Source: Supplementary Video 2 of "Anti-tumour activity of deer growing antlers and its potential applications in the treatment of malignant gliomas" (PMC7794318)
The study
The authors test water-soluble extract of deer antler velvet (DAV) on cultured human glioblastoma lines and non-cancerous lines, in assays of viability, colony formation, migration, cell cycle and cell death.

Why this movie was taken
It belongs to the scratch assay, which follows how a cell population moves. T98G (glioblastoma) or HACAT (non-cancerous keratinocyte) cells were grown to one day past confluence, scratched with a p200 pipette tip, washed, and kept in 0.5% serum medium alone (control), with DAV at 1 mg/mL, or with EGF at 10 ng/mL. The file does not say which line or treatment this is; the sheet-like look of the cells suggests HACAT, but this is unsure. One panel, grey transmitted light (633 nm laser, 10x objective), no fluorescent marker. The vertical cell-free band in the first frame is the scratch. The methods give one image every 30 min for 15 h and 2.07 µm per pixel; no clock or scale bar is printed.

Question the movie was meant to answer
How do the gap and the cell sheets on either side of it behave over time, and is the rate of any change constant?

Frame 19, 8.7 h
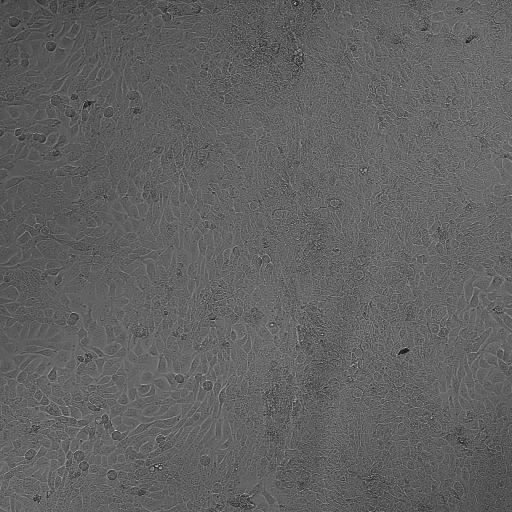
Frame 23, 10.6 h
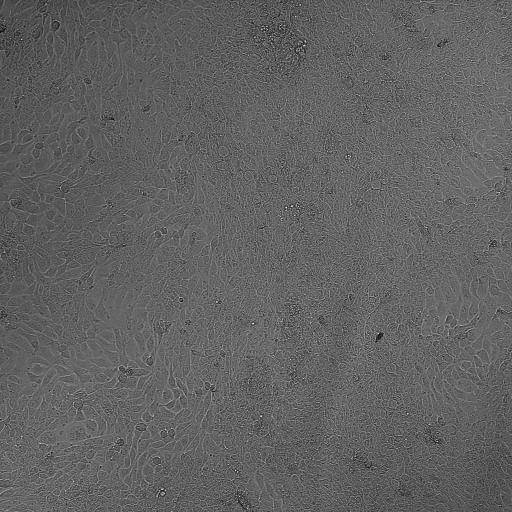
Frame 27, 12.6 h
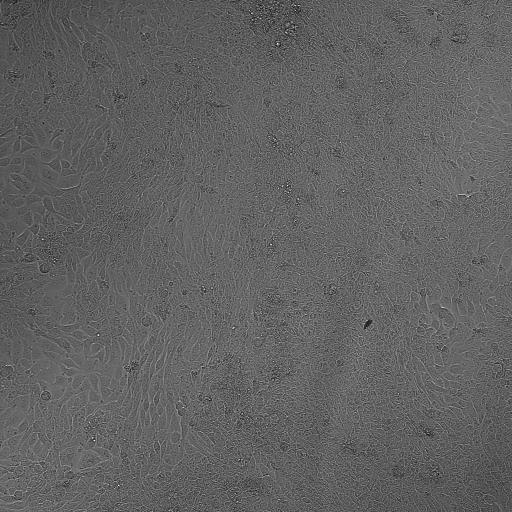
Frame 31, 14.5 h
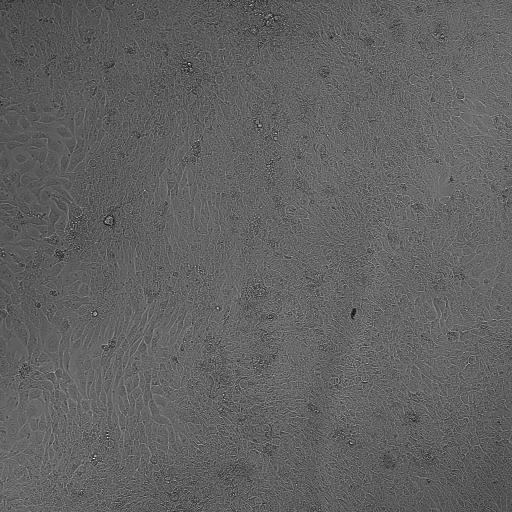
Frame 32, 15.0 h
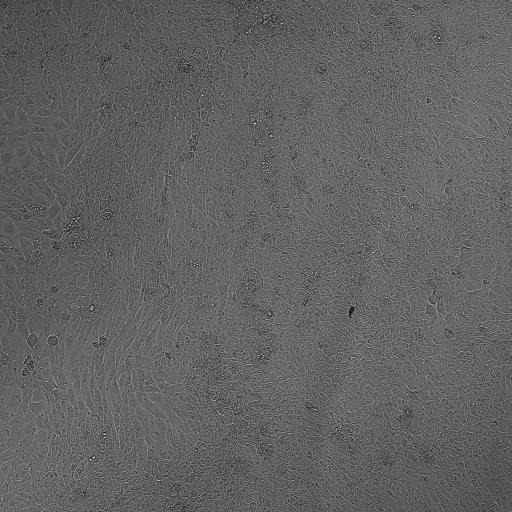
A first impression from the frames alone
A reversal of flow travels backward through the left sheet after closure. Cells beside the seam stop, then move away from it, and the line where opposing streams meet retreats through the left sheet at about 75 µm/h, several times faster than the cells move. Cells therefore reverse in succession rather than being carried. Some left cells move away faster than the right sheet advances, so pushing alone does not fit. A mechanical or signalling wave triggered by contact is one guess; unequal pressure between the sheets is another.

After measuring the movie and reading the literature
Healed skin-cell sheet reverses its flow backward
In one film of human skin cells closing a scratch, after the two sheets met a reversal of movement spread back through the left sheet faster than the cells themselves move while those cells were squeezed to about half their width; a second closing wound showed this only weakly.

What is missing comes first. There is one EGF closure, no count of cells on either side, and no readout of force, ERK or polarity; the cause is therefore untested.

The movie is HACAT keratinocytes with EGF. Both sheets flow into the scratch until they meet at about eight hours. The left sheet then turns round, beginning near the seam. Fixed specks on the plastic stay in place and tracking recovers known shifts, so this is not drift. Before closure at most 6 % of left-sheet vectors point away from the wound; at the end 74-79 % do. The zero-velocity line retreats at 73 ± 3.5 µm/h, about twice the incoming cell speed, close to the first reader's 75. Of 448 followed points, 446 turn, in order of distance from the seam, but these share a smoothed field and leave out the top and bottom rows. Taken row by row, the order holds in 6 of 8 bands; the top band turns almost together and the bottom one is disordered and turns before its gap has closed. The last change near the left edge is nearly simultaneous.

The reader's case for a triggered wave is weaker than it looks. All six left strips followed were squeezed to 0.45-0.66 of their width. If incoming cells stop once compacted, the edge of the stopped region must move backward faster than they do, as in a traffic jam. This is consistency within one velocity field, not proof. Left cells outrun the near right sheet in 5 of 8 intervals and the far right in 1 of 8, which pressure in a compressible sheet can produce.

Several measurements go against compaction alone. Compression began before contact. In Video 3, strips shrink as much while few or none of their points turn. A denser right sheet is suggested by eye but was not established. In the control, a sheet drifts away from its wound with no contact.

The only other closing movie, Video 3, repeats the retreat weakly: 3 of 4 bands, 103 of 384 points. The four that do not close show none.

The source paper plots gap area. Heinrich and colleagues, opened in part, reported reversal at colliding MDCK boundaries and flow into the less dense sheet. Backward waves in colliding monolayers are cited from a paper I could not open. What remains new is the measured front and compaction in one keratinocyte scratch: a new case of a known behaviour.

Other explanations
Active contact-triggered polarity or ERK relay (about 22 %). For: ordered turning in 6 of 8 bands, EGF medium, outpacing of the near right in 5 of 8 pairs, compression without reversal in Video 3. Against: right cells do not turn; the bottom band turns before its gap is closed; no reporter, untested.
Larger-scale flow from outside the field (about 14 %). For: the far right still flows in; the Video 1 right sheet flows away from its wound with no contact; top band and the last two pairs change almost together. Against: in 6 of 8 bands the reversal starts at the seam, after closure begins.
Ordinary swirling (about 3 %). Vertical flow is present; the retreat is nevertheless ordered in 6 of 8 bands.
Stage drift or tracking artefact (about 1 %). Fixed specks and synthetic shifts speak against it.

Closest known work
Nearest opened: PMC9276766 (Heinrich 2022, MDCK; read in part; its kymograph figure not seen). Cells at the boundary 'symmetrically reversed their velocity shortly after collision'; with size or density mismatch flow went toward the less dense or narrower tissue, modelled by pressure. Left as new after the passages read: the speed of the retreating zero-velocity line and the cell compression across it, in one keratinocyte scratch. Their kymographs may already contain such a line.
PMC5990758 (Tlili 2018; in part): waves travelling backward from a free front; cites backward waves in colliding monolayers.
Rodriguez-Franco 2017 (PMC5657559, could not be opened): known here only through those two papers; the main unread overlap.
PMC4109844 (Zaritsky 2014; in part): backward waves, most analyses stop at first contact.
PMC7757824 (in part): simulation of a Ras sheet displacing a normal one after collision; heterotypic.

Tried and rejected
Texture threshold for gap width missed narrow gaps (0 while a gap was visible), so contact times are from viewed frames. Phase correlation of the streak was unstable; replaced by the fixed-speck test. Zero-crossing and autocorrelation proxies did not establish a left-right density difference. Strict row-by-row contact triggering: not supported. 'Some left cells outrun the right sheet': kept only against the near right, 5 of 8 pairs. Not run: cell counts, automated row-wise contact times, trajectories in the edge rows.

